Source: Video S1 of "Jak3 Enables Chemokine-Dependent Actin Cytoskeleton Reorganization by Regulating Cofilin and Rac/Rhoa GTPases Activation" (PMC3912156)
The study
The authors ask whether the kinase Jak3 and Gαi proteins take part in how T lymphocytes respond to chemokines. They compare untreated-type controls with cells given a Jak3 inhibitor (WHI-P131) or pertussis toxin, looking at cell shape, F-actin, cofilin and the GTPases Rac1 and RhoA.

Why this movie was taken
It is the control of a set of three. Primary lymphocytes from peripheral lymph nodes of wild-type C57BL/6 mice, treated only with the solvent DMSO (0.06%), were plated on a chamber slide at 37°C and stimulated with the chemokine CCL21. Single panel, greyscale transmitted light, no fluorescent marker; inverted microscope, 40× objective. Images were captured every 3 s for 25 min; the printed clock (h:mm:ss) runs to 0:24:59. No scale bar is visible. Small arrows drawn on the frames were added by the authors to point at cells; the movie caption does not explain them. Many file frames are repeats.

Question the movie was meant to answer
What do the shape and movement of control lymphocytes look like over time in the presence of CCL21, and do all cells behave alike?

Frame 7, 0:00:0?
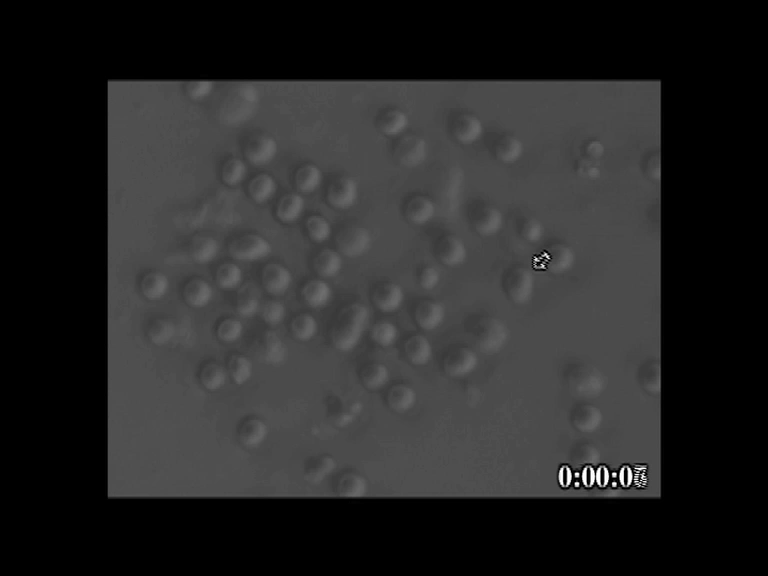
These are primary lymphocytes from mouse lymph nodes, mostly resting T cells with B cells among them, which unlabelled transmitted light cannot tell apart. In vivo, CCL21 displayed in lymph nodes and on their entry vessels engages the receptor CCR7. From other work, CCR7 signals through Gαi to Rac and RhoA, while cofilin severs and recycles actin filaments. Together these can break a round cell's symmetry into an actin-rich front and a contractile rear, the uropod, ready for crawling. This DMSO control shows how far that programme runs with Jak3 and Gαi uninhibited, and whether every cell follows it. The chemokine is described only as a stimulus, so no gradient, and no common direction, should be assumed.

At the start most cells are still unpolarised: they are round and smooth-edged, with no clear front or uropod, as expected of resting lymphocytes whose cortex is under even tension. A few are oval or elongated, including the cell at the arrow tip and a long one in the central cluster that could be two cells pressed together. They may be early responders or already polarised, since one frame cannot show when they changed. Blurred bodies lie outside the focal plane and may be unsettled cells or fixed debris, so they say little about the response, and a few small spherical bodies look like fragments of a dying cell.

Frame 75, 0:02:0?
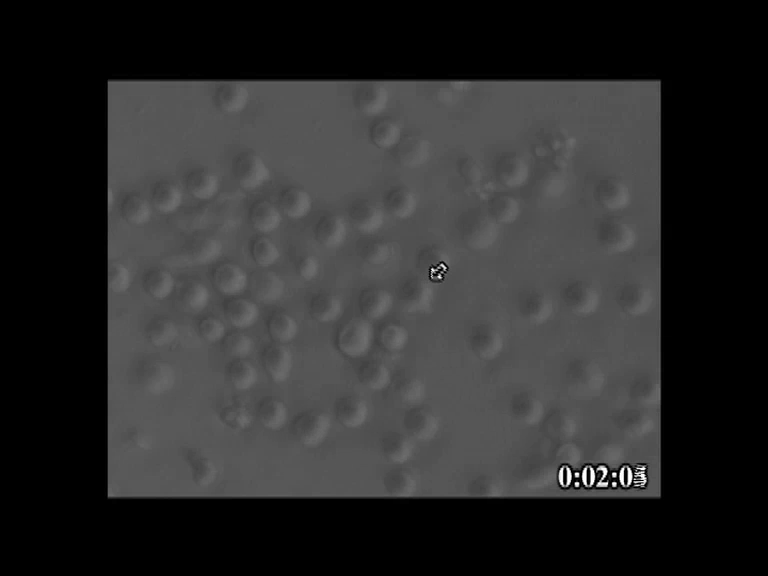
The lymphocytes have not yet begun visible crawling. What looks like migration is mostly passive drift of cells that have not gripped the surface. Loose cells move the same way while staying round, about four cell diameters in two minutes, and a cluster of dead-cell fragments travels with them, which only flow could do. A few cells in the central cluster hardly shift, so they have probably settled or attached, perhaps through integrins.

Shape is therefore the better readout of CCL21 so far. The arrowed cell, the one at the arrow tip, has turned from oval to angular and now bears a pointed corner. It covers only about three diameters, so a round cell that began on its far side catches up with it. Slower travel with a new corner may be a first break in symmetry with brief contacts to the surface, probably with local actin growth, though drift, rotation and a focus change make this tentative. A small body low in the field looks extended too, but it was irregular from the start and may be debris. The long central cell rounded into one large body within about half a minute, so it was probably a single cell, either retracting or tipping end-on.

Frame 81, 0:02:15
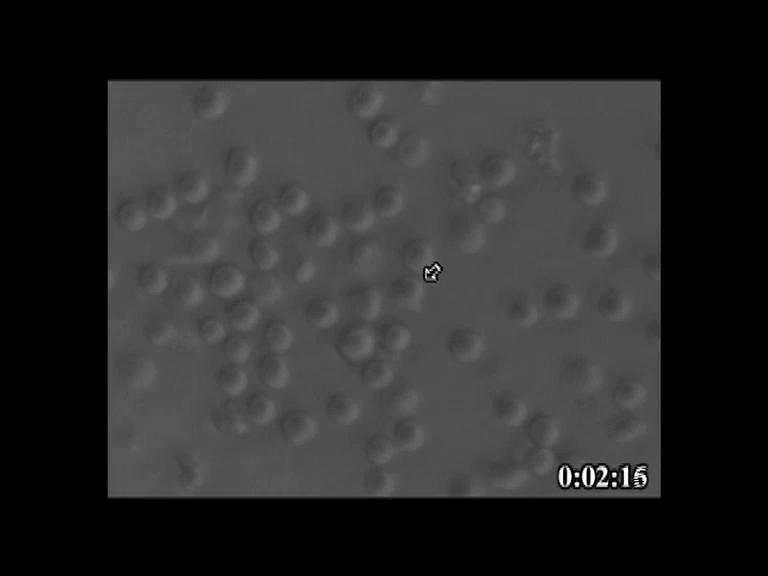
The lymphocytes show no convincing crawling over these roughly ten seconds, and attachment still separates them more than polarity does. The loose cells to the right of the cluster stay round and shift together by nearly half a cell diameter. If they are about 7 µm wide, as resting lymphocytes usually are, that is roughly 18 µm/min, faster than typical T cell crawling, so drift remains the better explanation. Several cluster cells hold their place against this flow, presumably through adhesion. Among them is a cell that looks elongated, a candidate for an already polarised cell.

The arrowed cell keeps its pointed corner as it moves only about a quarter of a diameter, which makes a real cortical protrusion more likely, though not proven actin-driven. An upper cell loses a similar corner within seconds, either by retracting it or by rolling. The loose cell that has overtaken the arrowed one looks round as it comes into clearer focus, so it has no evident front or uropod yet.

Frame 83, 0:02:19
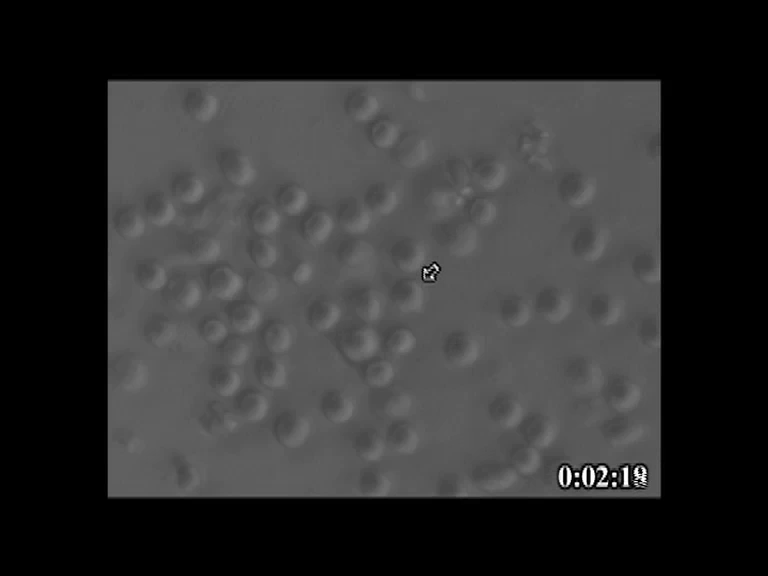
Over these four seconds the lymphocytes still show no convincing crawling. The loose round cells to the right of the cluster shift together by about a quarter of a cell diameter, and the dead-cell fragments go with them, so flow is still carrying unattached cells. The round cell beside the arrowed one moves the same way, without a visible front or uropod.

The arrowed cell itself barely moves, so it may now be gripping the surface, although its corner looks blunter. That weakens the earlier reading of a stable protrusion: the corner may have retracted, or the cell may have tilted.

A large cell low in the central cluster also resists the flow, and a thin, faint edge now stands clear of its lower left side, toward a neighbour. This could be a flat lamella, the sheet that Rac-driven actin growth would produce in a cell already attached. Overlap with the neighbour or a focus change could look similar, so it needs to persist.

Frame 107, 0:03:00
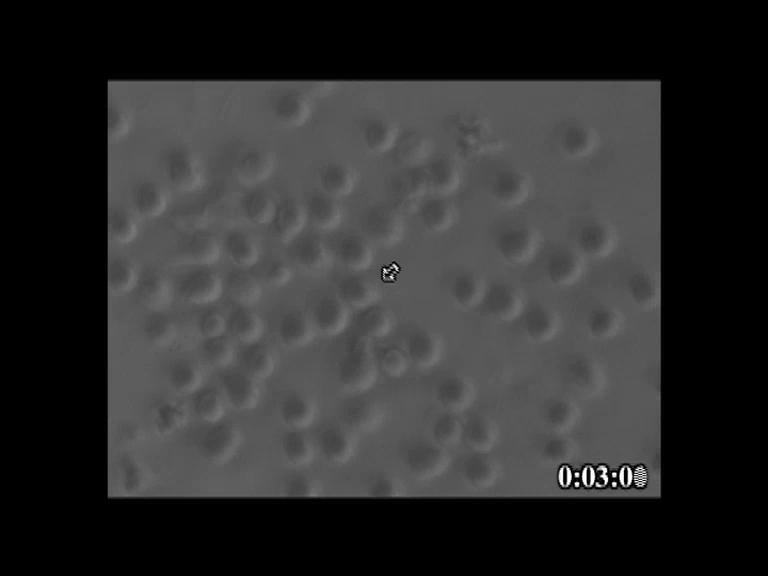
Adhesion and shape change now appear in the same few cells, while most lymphocytes remain round and drift. Loose cells and dead-cell fragments travel together by about one and a half cell diameters in about 40 s, slower than before, and the round neighbour of the arrowed cell goes with them without a visible uropod. The arrowed cell moves along only slightly less far, so any grip on the surface was brief or weak.

In the upper central group, a cell that was round becomes tapered, with a pointed end that persists while it moves only about half as far as the loose cells. It is the best candidate yet for polarisation, probably by Rac-driven actin growth at one side and RhoA-driven contraction at the other.

The large low central cell stays put and turns elongated and irregular, although its thin edge did not last and neighbours overlap it. A small round cell beside it shifts steadily against the drift by over half its diameter. That could be early crawling, or pushing by its neighbour.

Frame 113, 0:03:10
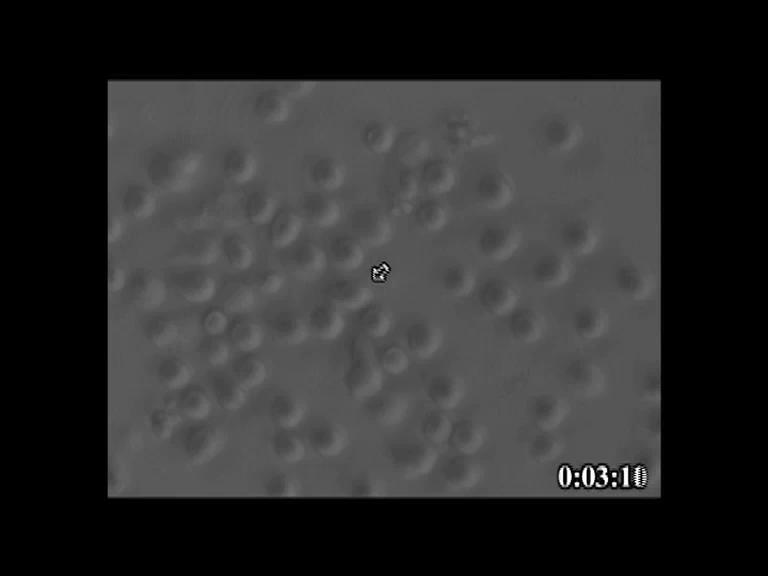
Attached lymphocytes are separating further from loose ones, and a few now move differently from the drift, a first hint of self-generated movement. Loose round cells at the right drift together by about half a cell diameter in 10 s, much the same rate as before.

In the upper central group, the tapered cell shifts toward its former pointed end, largely across the drift, and becomes oval. Its body may have followed an actin-rich protrusion, but tilting could also blunt the point. The large low central cell stays attached and now looks club-shaped, with a narrow upper part and a rounded body. Contraction behind the cell body could shape a uropod like this, although overlapping cells remain possible.

A blurred cell just below it shifts against the drift by over half a diameter. That is fast for crawling, so a push or local eddy is as likely. The small round neighbour now holds still, which weakens the earlier crawling reading and favours simple adhesion.

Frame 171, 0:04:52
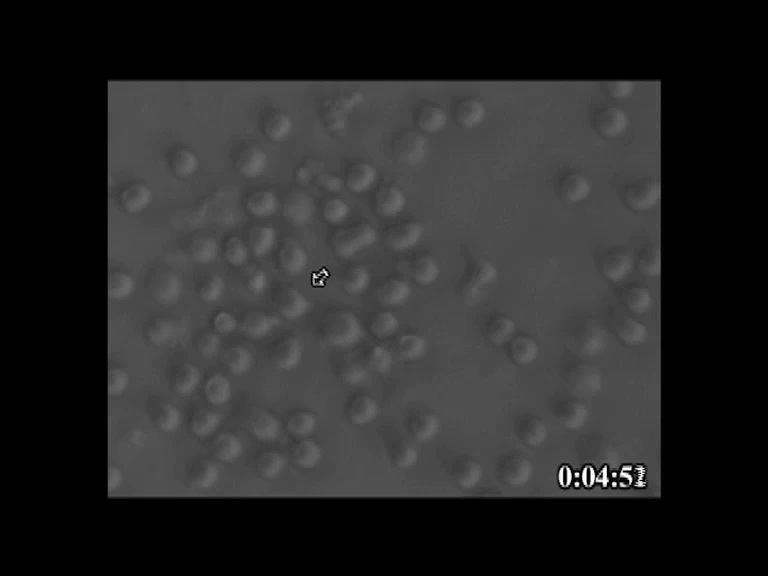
The lymphocytes now show their first convincing polarisation and slow, possibly self-driven movement, though only in a subset around the central cluster. The arrowed cell stretches into a rod, then becomes wedge-shaped, with a broad body leading and a narrow point trailing. It advances about one and a half diameters along the drift while loose round cells cover more than three, so it is probably gripping the surface intermittently, and flow alone would not explain its sustained asymmetry. Probably Rac-driven actin growth extends the front while RhoA-driven contraction shapes the rear.

The large low central cell spreads, then blurs behind a small neighbour for about half a minute and reappears rounded, about one diameter across the drift and toward its formerly narrow end. That would suit slow crawling, and my earlier uropod reading was probably wrong, but the overlap leaves the path uncertain. A neighbour also stretches into a rod and then shortens, suggesting cycles of extension and contraction.

A once-round cell to the right turns angular as its drift slows. Of a round pair nearby, one cell holds still and the other moves only slowly, neither polarising while fragments still drift, so holding on and changing shape are separable.

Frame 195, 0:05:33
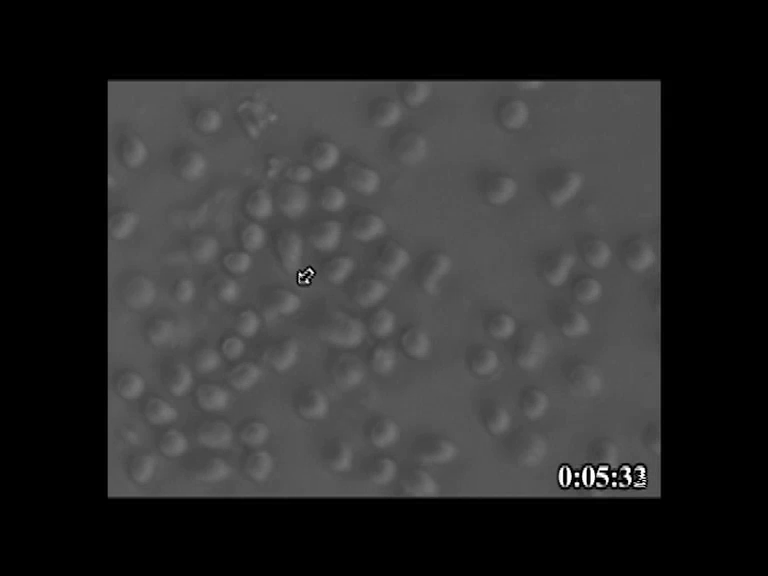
The polarised state is spreading beyond the central cluster, and it is reversible. To the right, several lymphocytes are now rods or wedges. One stays elongated while travelling about as fast as its round neighbour, roughly two and a quarter diameters in 40 s. CCR7 signalling can thus apparently reshape a cell before it grips the surface firmly; fragments still move with the flow, so this travel is not crawling. In other work, naive human T cells also polarise in CCL21 without adhering (PMC10562802).

Just above the arrow, a cell stretches into a tapered shape without advancing. Below the arrow, the wedge-shaped cell hardly moves, but a faint sheet now extends from its lower left, possibly a Rac-driven lamella. A nearby cell does the opposite: its narrow tail disappears and it rounds up within about 30 s, probably by cortical contraction, perhaps helped by cofilin-driven actin turnover.

In the round pair to the right, one cell holds still while the other swings around it with the flow by about one and a half diameters, so one of two similar round neighbours is attached and the other is loose.

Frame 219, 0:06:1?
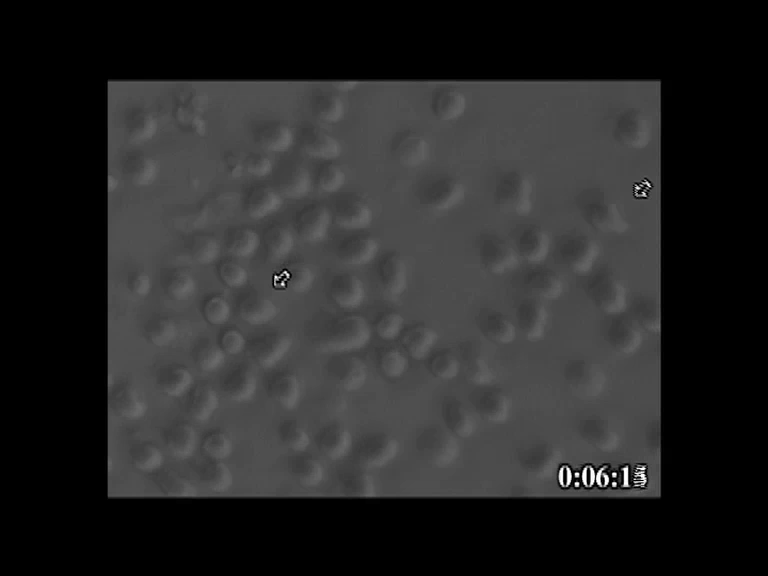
Lymphocytes are now anchoring and changing shape in different combinations, as expected if CCL21 triggers integrin adhesion and cytoskeletal polarity through partly separate routes. Just below the arrowed wedge cell, one lymphocyte narrows into a thin rod with little net movement, and the large cell to its right lengthens while staying in place against the drift. Probably Rac-driven actin growth lengthens these attached cells while RhoA-driven tension holds their sides. A small round cell beside them holds still throughout without polarising, so anchoring alone does not produce a front and rear.

The arrowed cell loses its faint lower-left sheet within about 15 s, while its body shifts about one diameter to that side. The body may have followed a lamella, at a plausible crawling speed, but fragments drift the same way over twice as far. The tapered cell above it shortens again, another reversal.

Farther right, a drifting rod becomes three-cornered, and a newly arrowed, irregular cell has a flattened corner, perhaps a protrusion. A focus shift may exaggerate these outlines.

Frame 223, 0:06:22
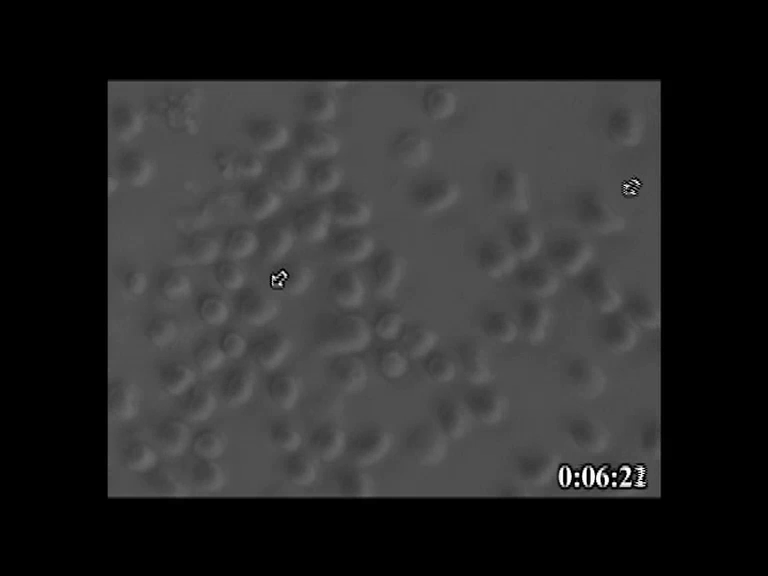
Attachment, shape and movement remain separate across the population, and these few seconds add one clear stretching event. In the newly arrowed cell, the body shifts with the drift farther than its flattened corner, leaving a longer cell with a trailing point. I suggested that corner might be a protrusion; it now looks more like a rear. It could be a contracting uropod or a spot of adhesion pulled out by flow, and blur leaves this open.

Loose cells and fragments drift by about a third of a diameter, mostly early in the interval, so none of that counts as crawling. To the right, one rod-like cell and its rounder neighbour hold position, as two round cells beside the central cluster do, so polarised and unpolarised cells can both resist flow, probably through integrins. The large elongated cell next to those two also stays anchored without advancing. Elongation, presumably driven by CCR7 signalling, therefore need not produce immediate migration.

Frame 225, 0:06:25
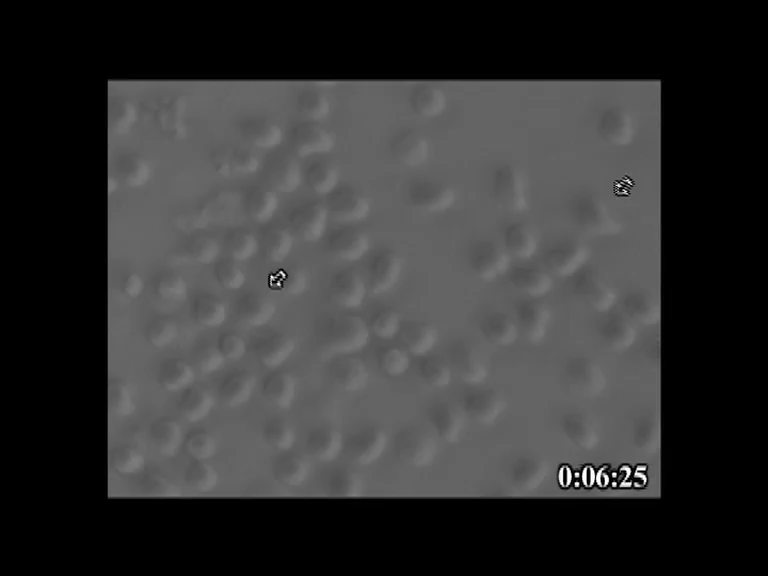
Over these three seconds the lymphocytes mostly keep their existing states, and no cell shows a new episode of crawling. Loose round cells near the top and right edge drift by about a quarter of a diameter. The rod-shaped cell left of the right-hand arrow barely shifts and keeps its long, narrow outline. It therefore appears both polarised and anchored for now, probably through integrins engaged downstream of CCR7, though it need not be advancing.

The arrowed cell also lags behind its loose neighbour and still has a point on the side away from the drift. That persistence slightly favours a real rear or adhesion site over a chance tilt, but cannot separate uropod contraction from tethering against flow. A loose cell near the lower right looks narrower as it drifts; overall contrast changes too, so rotation or focus could explain this. The large elongated cell and its small round neighbours hold position, again showing adhesion with and without polarity.

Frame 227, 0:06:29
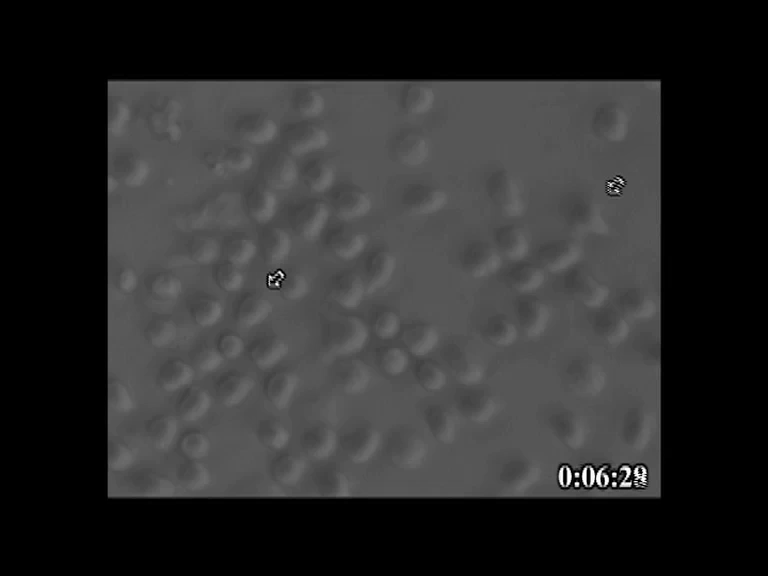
The lymphocytes show no new crawling in these four seconds, but two cells I had read as held to the surface now appear to be drifting. The cell by the right-hand arrow moves about a third of a diameter, much like its loose neighbours, and its trailing point travels with it. A fixed adhesion site pulled out by flow would have stayed behind, so tethering is now less likely. The tapered shape is more probably held by the cell's own cortex, perhaps as a uropod under RhoA-driven tension, although tilt and focus changes could still contribute.

The nearby rod also shifts while staying elongated, so my earlier reading that it was anchored needs correcting: polarity can apparently persist without firm grip.

Adhesion without polarity also recurs. The round cell left from the former pair, to the right of the cluster, has held the same spot for more than two minutes without elongating, while its partner has been carried off. A blurred body farther right also stays put, but it lies out of focus and may not be a responding cell. The large elongated central cell and its small round neighbours remain in place, presumably through integrins.

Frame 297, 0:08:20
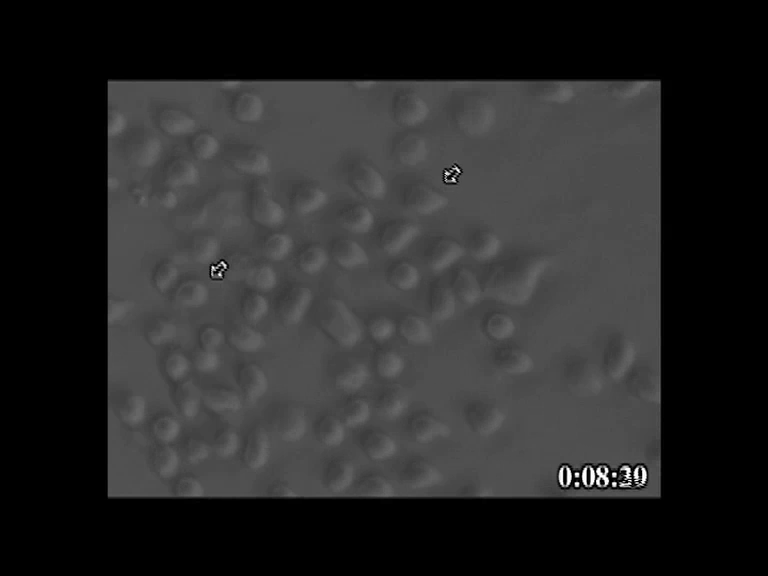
The polarised state now proves durable in some lymphocytes, while others cycle through it quickly. The cell by the right-hand arrow keeps a trailing point for much of the interval, narrowing and briefly rounding along the way. It travels about five diameters, slightly less than a round neighbour above it, so flow still accounts for the distance. The point's persistence and return favour a cortex-held rear, probably under RhoA-driven tension, over a chance tilt. A cell lower down stretches into a thin rod, then shortens to a compact body with a trailing tail.

The large central cell stays anchored and fairly rounded for over a minute, then lengthens into a rod within about 20 s, still without advancing. Rac-driven actin growth could produce this on firm adhesions. Its small round neighbours barely move for nearly two minutes, strengthening the case for adhesion without polarity.

A very large tapered body drifts in from the right; it could be overlapping cells or a non-lymphoid cell.

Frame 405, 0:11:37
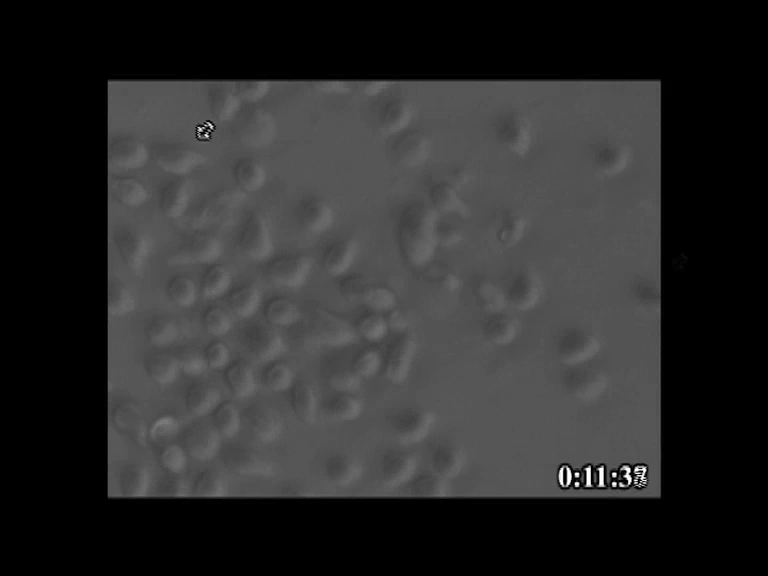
The lymphocytes now show polarity being remodelled over fixed adhesions. The large central cell stays within about one diameter of its starting place, yet shortens from a rod to a round body and then becomes wedge-shaped. At about 0:10:30 every cell jumps in place and shape while the clock advances only four seconds, so the recording was interrupted, probably for about half a minute at the drift speed. Afterwards what is probably the same cell is a rod lying across its earlier axis, and it ends as a thin, pointed wedge. Its polarity axis was apparently redrawn, probably by Rac-driven actin growth at new sites while RhoA-driven contraction and cofilin-driven turnover undid the old ones, but the switch itself was not seen.

Beside it, a compact cell reappears after the gap as a narrow rod and keeps that form for over a minute without clear crawling. Between the two, one small cell stays round and holds its place, so neighbours sharing the same CCL21 bath respond differently.

The right-hand arrowed cell still appears to carry a trailing point about eight diameters farther along, mostly by drift, which supports a durable, cell-held rear. The very large tapered body slows, stops and becomes oval beside other cells, so it has probably attached; its identity remains unclear.

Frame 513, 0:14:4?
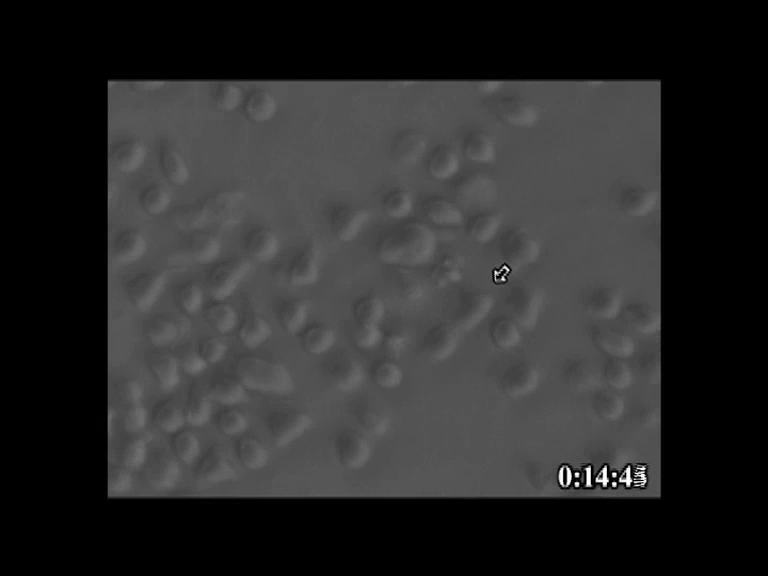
The lymphocytes now range from stable anchoring to repeated repolarisation with net movement. The large central cell passes from wedge to rod, rounds up, bends into a crescent, becomes three-cornered and ends as a broad rod, while shifting about two to three diameters in three minutes. That suits slow crawling, probably with Rac-driven fronts replacing one another as RhoA contraction and cofilin turnover clear old ones. It goes the way of the drift but covers only about half the distance of loose cells, so flow may assist.

The newly marked cell to the right goes from a wedge to an upright narrow form and a compact body, slowing from about one and a half diameters per minute to under one, while loose cells still cover about two and a half. It ends as a narrow rod, so it has probably gripped the surface, though not fixed itself, presumably through integrins. Lower down, a drifting cell keeps a tapered shape for about a minute, again showing polarity without firm grip.

One small cell near the large one stays round and nearly in place throughout, as does the attached very large body, so responses remain unequal.

